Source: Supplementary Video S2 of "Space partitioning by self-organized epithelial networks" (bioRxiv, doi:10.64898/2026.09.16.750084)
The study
The authors seed human pancreatic duct epithelial cells (HPDE/H6c7, HPV18 E6E7-immortalized) as single cells on top of a Matrigel layer, film them inside the incubator with a label-free lensless holographic microscope, and use image segmentation and graph measures to study how the cells arrange themselves.

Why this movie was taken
It illustrates the analysis pipeline, EpiNet. No drug treatment is mentioned. Four panels show the same field: top left, phase-reconstructed holographic image (optical path difference, no fluorescent marker); top right, binary mask from a U-Net neural network; bottom left, planar graph drawn from the skeletonized mask; bottom right, simplified graph after removing nodes with fewer than two neighbours and angle-filtering degree-2 nodes. Node colour gives the number of connections: violet none, dark blue one, blue two, cyan three. The printed clock runs from 0 to 5880 min, about 60 min per frame (inferred from 99 frames). The yellow scale bar's length is not given in the text available.

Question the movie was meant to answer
How do the arrangement of the cells and the connections between them change over time, and how do the mask and graphs represent this?

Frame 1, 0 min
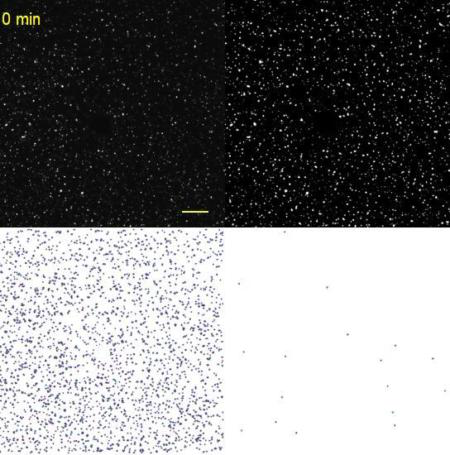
The human pancreatic duct cells start as a scattered population of individuals, with almost no multicellular structure. In the duct, such cells form a polarized tube, held to one another by E-cadherin junctions and to a laminin- and collagen IV-rich basement membrane by integrins. Matrigel supplies similar ligands on a soft, deformable surface. The E6/E7 proteins, which disable p53 and Rb, keep the cells able to divide. From other epithelia on soft matrix, single cells can crawl, pull on the gel, adhere on contact and assemble into clusters, cords or sheets. The experiment asks which arrangement emerges here, and how fast.

At 0 min the cells appear as small compact spots of optical path difference, a signal that rises with cell thickness and dry mass, so they are probably still rounded and barely spread. They lie fairly evenly over the gel, apart from a few sparse patches such as one near the centre, and no cords or sheets join them. The mask accordingly breaks into separate dots, and the full graph is a cloud of nodes with essentially no visible links. Pruning leaves only about fifteen points, perhaps touching cells or skeleton irregularities. Proximity here does not prove adhesion, since no junction marker is imaged.

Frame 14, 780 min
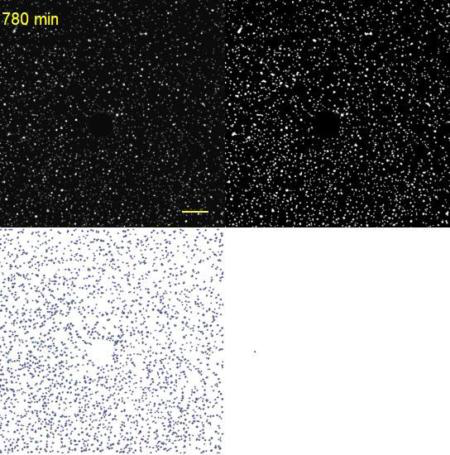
Over these 13 hours the duct cells stay almost where they landed and only a few begin to gather, so no network forms. After the first hour about 94% of the detected spots keep their position from one hour to the next, and about 85% of those present at 180 min are still in place at 780 min. Their optical path signal strengthens steadily. The number of spots also rises, fastest in the first few hours, as faint ones in place become detectable. That probably reflects cells settling onto the Matrigel, engaging it through integrins and coming into focus; division, growth in dry mass or better reconstruction could contribute.

A few larger bodies appear late, near the left edge and in the upper left, where neighbours seem to have joined. Short crawling, traction through the soft gel and E-cadherin adhesion on contact could all do this, though division within a group is not excluded.

The graph still consists almost entirely of unlinked nodes, and the pruned version falls from about fifteen points to none by 420 min, then one. The early points were therefore probably segmentation irregularities rather than touching cells. The round cell-free spot near the centre keeps its place and sharp rim, so it is a fixed feature such as a gel defect, a bubble or an artefact, not a chance sparse patch.

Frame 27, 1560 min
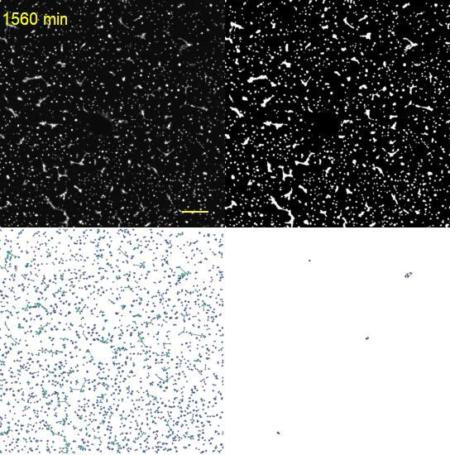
The duct cells have switched from scattered individuals to short multicellular cords, the first real architecture here. Clusters appear by about 1020 min, mainly on the left, then across the field, and lengthening is most obvious after 1320 min. Near the bottom left, bodies that were separate at 1320 min elongate and join into one winding cord by 1560 min, while free cells thin out. That points to recruitment and fusion more than division, which would probably be too slow alone.

The groups elongate and branch instead of rounding into spheres. Cells may feel neighbours through pulls on the soft gel, as proposed for airway smooth muscle cells on Matrigel with collagen (PMC9424768), and E-cadherin could hold them on contact. Strong myosin contraction is probably not what limits this step: in the study's companion drug movie, cells given blebbistatin or the ROCK inhibitor Y27632 build cords sooner than the control, while ML7 (against myosin light-chain kinase) and ML141 (against Cdc42) delay them. Protrusive crawling plus adhesion is therefore at least as likely. Neither force nor junctions are imaged.

The full graph now shows links and three-way nodes along these cords. The simplified graph keeps only four tiny remnants, probably because open-ended cords are pruned away: cells are connected locally, without a closed mesh.

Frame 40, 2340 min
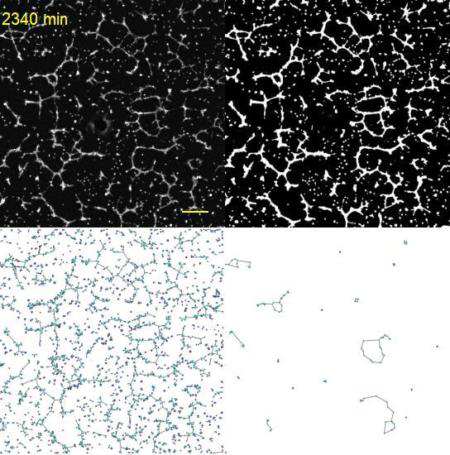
The duct cells now link their separate cords into a branched, partly closed network. Until about 1920 min the cords mostly lengthen and multiply. By 2100 min neighbouring cords have met end to end or end to side, and by 2340 min some enclose cell-poor spaces, as in the stacked loops right of centre. Free cells thin out beside the cords, so recruitment still seems to supply most of the growth, although division may contribute.

Cords extending toward one another across gaps fit traction transmitted through the strained gel, with contact adhesion probably securing each meeting. The many Y-shaped junctions suggest tension shared among three arms, but chemical attraction is also possible, and force is not measured.

The full graph gains long linked chains. The simplified graph now retains several multi-node pieces, including a polygon around the lower of those loops. Many of its pieces change between time points, and the large cords are mostly omitted, so it captures local closure and understates overall connection.

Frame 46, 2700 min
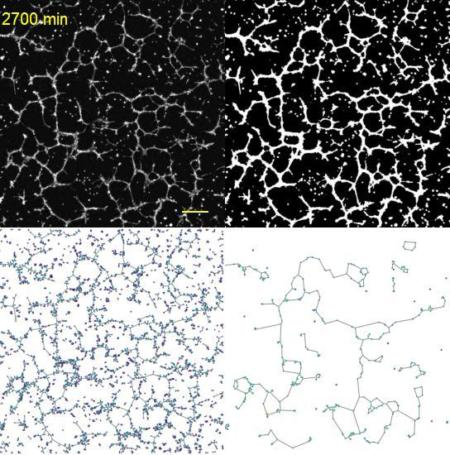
The duct cells have crossed from regional cords to a network that spans most of the field: the largest connected piece grows from about 8% of the cell area to 68%. In these 6 hours, shorter than a typical epithelial cell cycle, cords mostly extend and meet, so movement and fusion of existing cells must dominate over division. On the left, a vertical cord reaches a small cell-lined loop by about 2460 min. By 2580 min the stacked loops right of centre join the cords beneath them, and by 2700 min a bridge links them to the left half.

A few contacts between already long cords can join whole regions, which explains the sudden rise in connection. Many arms are fairly straight between junctions, as expected if they are under tension, though this is unmeasured. Some older loops narrow and change outline, so the network is still remodelling.

The cell-free spot near the centre also closes: a bright rim tightens inward until about 2580 min, and loosely arranged cells occupy the place by 2700 min. It was therefore probably a physical obstacle, such as a bubble or a gel defect, not a reconstruction artefact.

The simplified graph goes from fragments to one large piece joining left and right at 2700 min, although some visible loops are still missing. Single cells remain in the gaps, unrecruited.

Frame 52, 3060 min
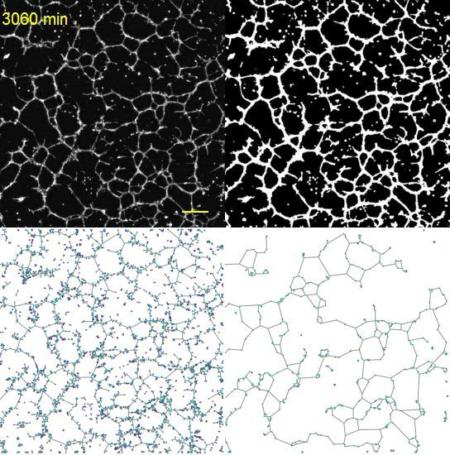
The duct cells are turning a spanning but open-ended network into a mesh of closed polygons. Over these 6 hours, free-ended arms extend and meet neighbouring cords. Paired polygons close on the left by about 3000 min, a cord encloses a large space near the right edge, and small compartments multiply in the lower right. Each closure gives cells a second route of attachment, so the tissue probably becomes mechanically more redundant.

Closure is accompanied by contraction: the small rectangular loop left of centre shrinks, and cords just below it merge into a thick node by about 2940 min. Straighter walls meeting mostly in threes resemble a foam-like balance of line tension, probably actomyosin pulling against adhesions and gel, though adhesion-driven zippering could also shrink loops.

The simplified graph changes from mainly branching chains to many polygons, now joined along the bottom as well. Some links come and go meanwhile, so the bridge at 2700 min marked marginal connection rather than a stable threshold.

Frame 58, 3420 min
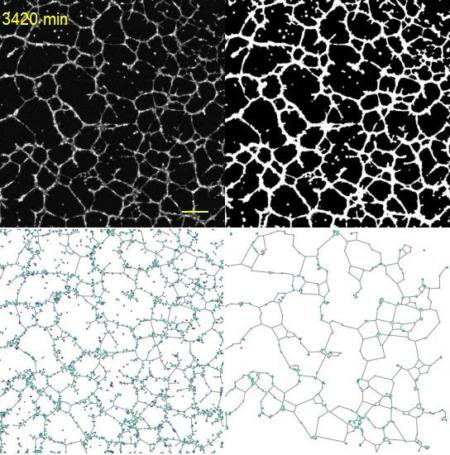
The duct cells are consolidating the mesh: they draw stragglers into existing walls and subdivide some open spaces. Near the centre, where the cell-free spot had been, loosely arranged cells condense into a star-shaped hub that joins the loop on its left by about 3240 min. Ragged groups in the upper left align into a continuous cord. In the lower half, a patch of separate cells stays dispersed until about 3300 min, then gathers into a compact cluster along a new cord by 3420 min. These gaps empty as nearby walls become cleaner, supporting recruitment, though some free cells may have died or left focus.

New cross-walls form small compartments right of centre and in the upper right, while many larger polygons keep their outlines. Meanwhile the small rectangular loop left of centre finishes shrinking: little of its opening is left at 3300 min and it is essentially shut by 3360 min, leaving a thick junction. The mesh is therefore maturing unevenly, gaining compartments in loose areas while a cell-rich one closes, probably through local traction and contact adhesion.

The full graph has fewer isolated nodes. The simplified graph gains the upper-left cord, a route through the central hub and more lower polygons, but still misses visible walls and fluctuates along the way.

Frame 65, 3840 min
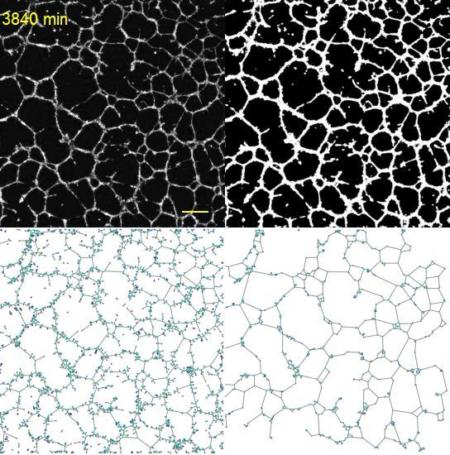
The duct-cell mesh is now turning over: some small compartments collapse while new ones form, and most large ones persist. The total number of compartments hardly changes over these 7 hours, so loss and gain roughly balance. Right of centre, the tight stack of compartments draws together into a dense node; its upper part fuses by about 3600 min and the small gaps beneath fill by about 3840 min. In the lower left a small compartment narrows steadily to a few remnants. As in foams and contracting epithelia, short walls under tension may pull in until opposite sides meet, and adhesion then zips them together. Cell rearrangement without strong contraction is still possible.

Construction continues where cells were still loose. The ragged upper-right population resolves into small polygons, and the central hub's free arm links to the wall on its right. Another arm grows across the large polygon left of centre, but has not clearly reached the far side by 3840 min.

The simplified graph gains upper-left and upper-right loops but still has open ends along the bottom. A changed loop count therefore mixes real closure and collapse with detection flicker.

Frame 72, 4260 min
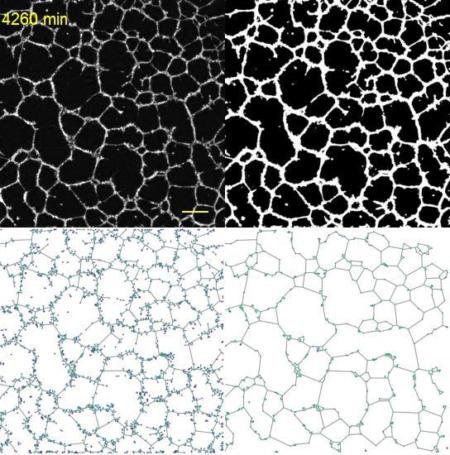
The duct-cell mesh is now being cleaned up and reworked: cells line up into continuous walls while some internal partitions disappear. Below the centre, loose cells and short arms clear out of a broad space. Many seem to join its left and upper walls, which become continuous mainly after about 4080 min, although death or loss of focus could remove some. The ragged upper-left cells also resolve into polygons. The arm growing across the polygon left of centre reaches its far side by about 3900 min, but the new wall is drawn thin and is barely continuous by 4260 min, so first contact has not yet made it stable.

Right of centre, a thin wall is lost between about 4020 and 4140 min, merging two spaces and leaving a cell-rich stub. Its middle thins before the lower part shortens, which fits a stretched cord parting and recoiling into its anchor, though zippering is possible. The number of compartments does not fall over the interval, so such losses are offset by new divisions elsewhere.

The simplified graph gains lower loops and follows the merged space, yet omits the thinning crossing wall, where the mask itself is interrupted.

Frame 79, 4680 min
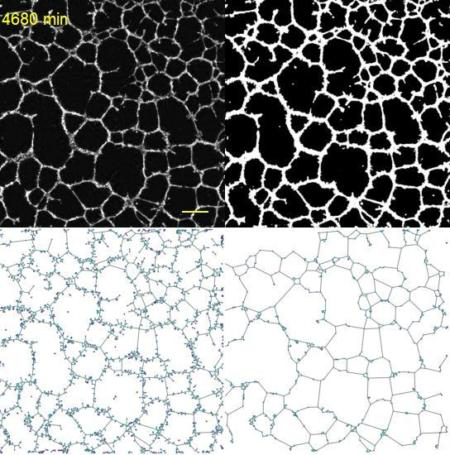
The duct-cell mesh is losing small compartments slowly by loop collapse, while arms divide other spaces. The clearest collapse is a tiny ring at the bottom, right of centre: it tightens steadily from 4260 min and is gone by about 4560 min, leaving a dense hub with arms radiating outward. Small loops in the lower left also close into a thick junction. Such hubs fit tension drawing short walls together and adhesion retaining the cells, though active crawling inward could look similar.

Just left of the new hub, two neighbouring spaces merge as their partition disappears, and in the lower left another thin cord parts between 4620 and 4680 min. Conversely, an arm grows across the small lower-left ring and attaches by about 4680 min, splitting it. The cell-rich stub left by the earlier wall loss reorganizes into small compartments, so detached cells can apparently be reused. A free arm lengthens into the large space beside it without reaching the far side. The thin wall left of centre slides its lower end along the neighbouring wall to a junction, still thin and beaded.

The simplified graph recovers several central walls but omits that wall and the thin vertical wall farther left, where small breaks in the mask make separate spaces look like one.

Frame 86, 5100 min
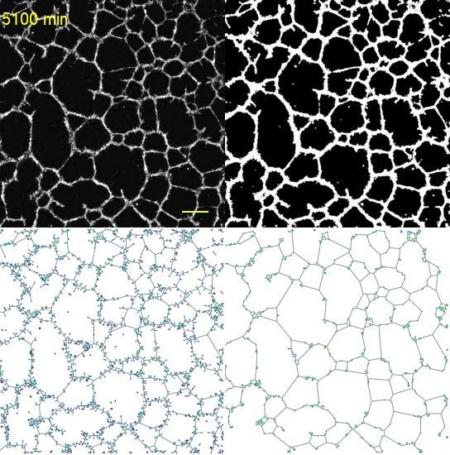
The duct-cell mesh keeps turning over, now with a clear wall loss and a matching wall gain. At the lower left, the thin diagonal cord between two polygons persists to about 4980 min and is gone within the next hour, leaving short cell-rich stubs inside one broad space. Loss that fast fits a stretched cord failing at a weak contact and recoiling under tension. Slow crawling or zippering fits less well. Beside it, half of the recently split ring tightens until it is almost closed.

Elsewhere cells build and tighten. The free arm right of centre, unattached at 4680 min, meets the opposite cells between about 4920 and 4980 min and divides the space, so a dangling cord can still find a partner. The hub's crowded lower-right arms merge into fewer walls, and a tiny central compartment shrinks further, both consistent with adhesive zippering. Left of centre, the beaded crossing wall thickens for a while, then by 5100 min has thinned again, most of it to a faint thread below a thicker upper stub.

Compartment number hardly changes. The simplified graph recovers the vertical wall at the left and follows the lower-left merger. It omits the thin wall just made by the arm, which is still continuous, so here missed detection mimics rupture; its omission of the crossing wall precedes a real failure.

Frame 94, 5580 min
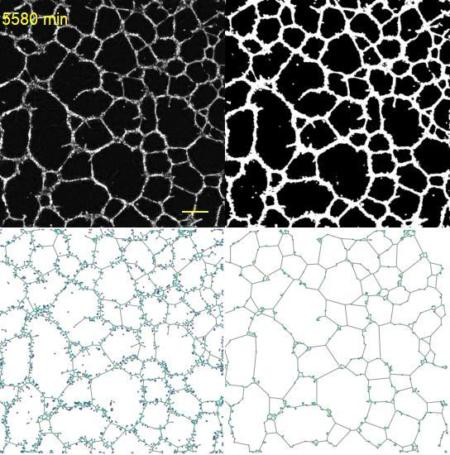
The duct-cell mesh is still remodelling and smoothing, with failed or dangling cords recycled rather than left in place. The thin crossing wall left of centre finishes parting from its lower attachment by 5160 min and its upper stub is drawn in, merging two spaces; that again fits detachment under tension. Cells at the surviving upper junction then form an arm that lengthens and curves leftward over the next seven hours, yet remains free-ended at 5580 min. This slow phase looks more like crawling or recruitment than recoil.

The wall built shortly before by another arm, right of it, also proves weak: its right end comes loose at about 5160 min, stays faint or broken until about 5400 min, then reattaches to a nearby junction from about 5460 min. A detached cord can therefore be caught again within hours.

The tiny central compartment finishes collapsing by about 5400 min. Stubs left by the lower-left wall loss are reabsorbed, leaving a smooth rim, probably as contraction and adhesion draw their cells into the walls. Upper-left cells rebuild a small closed loop.

The simplified graph correctly merges the spaces around the free arm. It also recovers the reattached wall, now joined by a new partition beneath it.

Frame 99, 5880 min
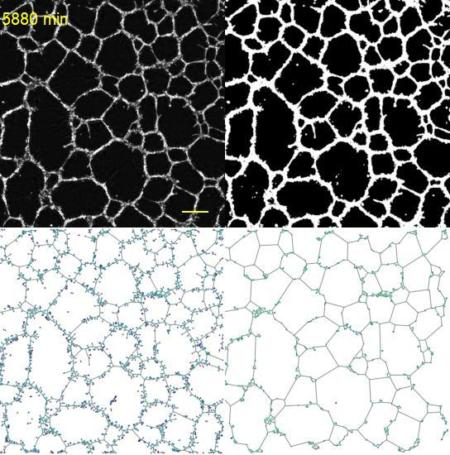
The duct-cell mesh keeps rebuilding to the end. The free arm left of centre comes within a small gap of the opposite wall at 5700 min, is joined by 5760 min and stays joined, becoming a smooth, continuous partition. It restores the division lost near 5160 min, though along a new path. Slow crawling or recruitment probably carried the arm across, and adhesion on contact then secured it. Another arm grows into the polygon below and is still free-ended at 5880 min.

To the right of the restored partition, a young thin wall breaks at about 5700 min, leaves two facing stubs, and closes again by 5880 min, so a break can also heal within about three hours when the ends stay close. Nearby, cells compact short structures. Stubs on a wall right of centre curl back and fold in beside a shrinking small compartment. In the upper right, a small ring tightens next to a thickening cell-rich junction, consistent with contraction and zippering.

The simplified graph recovers the restored partition and now follows nearly all of the mask. Most large polygons persist, so by the end the cells hold a durable mesh whose individual links keep turning over. Whether these cords have lumens or apical-basal polarity cannot be judged without markers.

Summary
Single human pancreatic duct cells on Matrigel built a connected mesh, then kept remodelling it. They probably grip the gel through integrins and hold neighbours through E-cadherin, with some tension in the cords; none of these is imaged. Until about 780 min most cells stayed separate and in place. From about 1020 min they clustered, and by 1560 min had formed short branching cords. Cords met end to end or end to side by 2340 min and spanned most of the field by 2700 min, too fast for division to be the main cause. Free arms then closed polygons, and a mesh was established by 3420 min as stragglers joined the walls. Thereafter loss and gain nearly balanced. Small loops collapsed into junctions (shut by about 3360 and 4560 min) and some walls parted (about 4080, 5040 and 5160 min), while free arms divided spaces (about 3900, 4950 and 5760 min). From about 3500 to 5800 min the number of compartments fell by only about 10 to 20%, while the smallest became at least half as numerous and the walls smoother: slow coarsening offset by new partitions.

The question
The movie answers this clearly for arrangement and only partly for connection. Cells go from isolated individuals (0 min) to branched cords (2340 min), closed polygons (3420 min) and a slowly remodelling mesh (to 5880 min). The mask follows the cell-covered area well but thickens walls and breaks at thin, beaded ones. The full graph follows the shift from unlinked to linked nodes, yet keeps many short spurs. The simplified graph reports closed architecture: nearly empty early, fragments at 2340 min, along about 80% of the mask's midlines at 3420 min and 95% at 5880 min. It omits open cords and some real walls, such as the vertical wall at the left at 4680 min, so brief changes can be detection flicker. Image contact does not prove adhesion.

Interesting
1. Wall loss is rapid but reversible. A wall left of centre was made by an arm (3900 min), stayed thin, parted by 5160 min, and the division was restored by another arm by 5760 min. Two other young walls broke and rejoined within hours. This suggests that new walls are weak until more cells join them, that they fail under tension, and that migration repairs them. I am confident of the sequence, moderately of the mechanism. Test with faster imaging, laser cutting of single walls, and E-cadherin and actin reporters.

2. Small loops collapse while most large ones persist, yet the mesh coarsens only slowly because arms keep dividing spaces. Line tension could drive collapse, as in foams, though zippering or crawling could too. I am confident of the pattern, unsure of the cause. Track loop area against side number, and count collapses and divisions with and without myosin inhibitors or E-cadherin block.

3. Cells able to keep dividing leave large spaces empty for days and form cords, not spheres or a sheet. Contraction may set the scale rather than build the network. In the study's companion drug movie, blebbistatin and the ROCK inhibitor Y27632 gave earlier, denser meshes, while ML7 and ML141 delayed them; in A431 carcinoma cells on Matrigel, reducing myosin II activity likewise left smaller cell-free areas (PMC6834294). Drugs have side effects, and I saw one field per condition, so I am confident of the arrangement and only moderately of this reading. Vary gel stiffness and cell density, track embedded beads and nuclei, and stain for lumen and polarity markers.

